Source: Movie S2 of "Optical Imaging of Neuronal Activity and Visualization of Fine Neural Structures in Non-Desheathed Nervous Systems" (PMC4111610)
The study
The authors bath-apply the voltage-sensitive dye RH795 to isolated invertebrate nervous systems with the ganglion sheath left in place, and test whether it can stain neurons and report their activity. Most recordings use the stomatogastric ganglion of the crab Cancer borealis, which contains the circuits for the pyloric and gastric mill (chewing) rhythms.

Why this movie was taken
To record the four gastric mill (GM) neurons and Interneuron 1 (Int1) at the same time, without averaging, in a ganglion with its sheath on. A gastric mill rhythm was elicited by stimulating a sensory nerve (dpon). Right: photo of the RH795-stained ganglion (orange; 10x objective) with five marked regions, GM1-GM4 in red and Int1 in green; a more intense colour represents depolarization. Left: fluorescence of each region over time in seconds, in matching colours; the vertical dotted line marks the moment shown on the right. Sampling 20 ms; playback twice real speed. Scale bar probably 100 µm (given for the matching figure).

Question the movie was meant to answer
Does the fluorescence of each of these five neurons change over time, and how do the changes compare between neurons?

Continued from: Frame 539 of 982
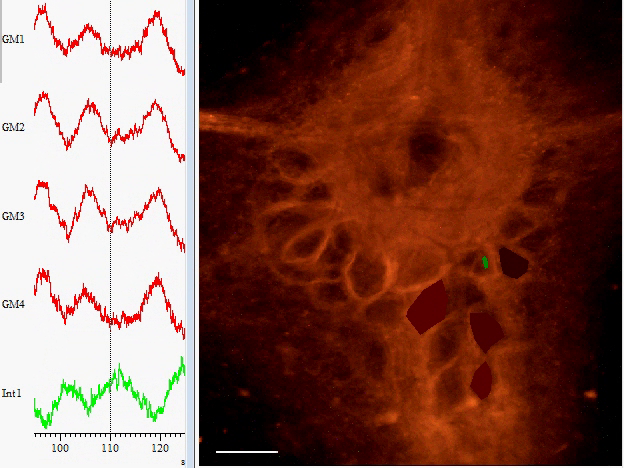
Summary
Stimulating the dpon elicits a gastric mill rhythm in which GM motor neurons, for protraction, alternate with Int1, active in retraction. In earlier work, Int1 and LG inhibit each other, MCN1 slowly excites LG, and CPN2 drives LG and the GMs through electrical synapses [PMC7889077]; none of these drivers was recorded here. All four GMs depolarize together near 29, 38 and 52 s, and Int1 dips each time. The 38 s burst is smallest in GM1 and GM4 and precedes a long retraction.

Everything after about 57 s repeats the display from 23 s onward, every 33.7 s, down to the small fluctuations. The movie replays one stretch of recording, so it holds only about three distinct cycles. The bursts at 63, 72, 86, 97, 106 and 119 s are the same three again and show no memory between cycles.

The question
Yes: fluorescence changes rhythmically in all five neurons, and the movie shows this clearly in unaveraged traces through the sheath. The GMs rise and fall nearly in phase (correlations 0.90–0.98), while Int1 changes oppositely (about -0.9; frames 1, 171). Int1's opposite sign, despite an adjacent GM, argues against bleaching or scattered light as the main source. Each soma follows one trace: large soma GM1, middle GM2, farthest from Int1 GM3, Int1's neighbour GM4. The GMs differ in amplitude and timing: GM1 and GM4 are weaker in the small burst (frame 277). The movie answers only partly how these differences arise. It does not resolve spikes, calibrate voltage or show more than about three cycles.

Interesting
1. *One 33.7 s record, looped.* With the slow waves removed, the remaining fluctuations still correlate at about 0.8–0.9 between repeats in every neuron. If the recording starts at zero on its axis, joins fall at 33.7, 67.4 and 101.2 s, within the brief weak retraction, where GM3 drops as GM4 jumps. The 9 s interval between the large and weak bursts could therefore be an artifact. This is suggestive only; the original data or nerve recordings would decide.

2. *GM neurons are not equivalent.* In the weak burst GM2 and GM3 reach over four fifths of their range and stay depolarized longer, while GM1 and GM4 reach about two thirds and fade early. In earlier work the GMs are only weakly coupled to one another [PMC5767152], so unequal CPN2 or LG drive could grade muscle recruitment. The difference is clear but rests on one burst. Paired intracellular recordings and more preparations would test it.

3. *No side consistently leads the switch.* At half amplitude Int1 leads by about a second near 49 s, both move together near 60 s, and the GMs lead by 0.5–1 s near 36 s, close to the possible join. Release, shared drive and protractor escape remain open with three transitions. Recording LG with Int1, and injecting current into Int1 before the switch, would separate them.

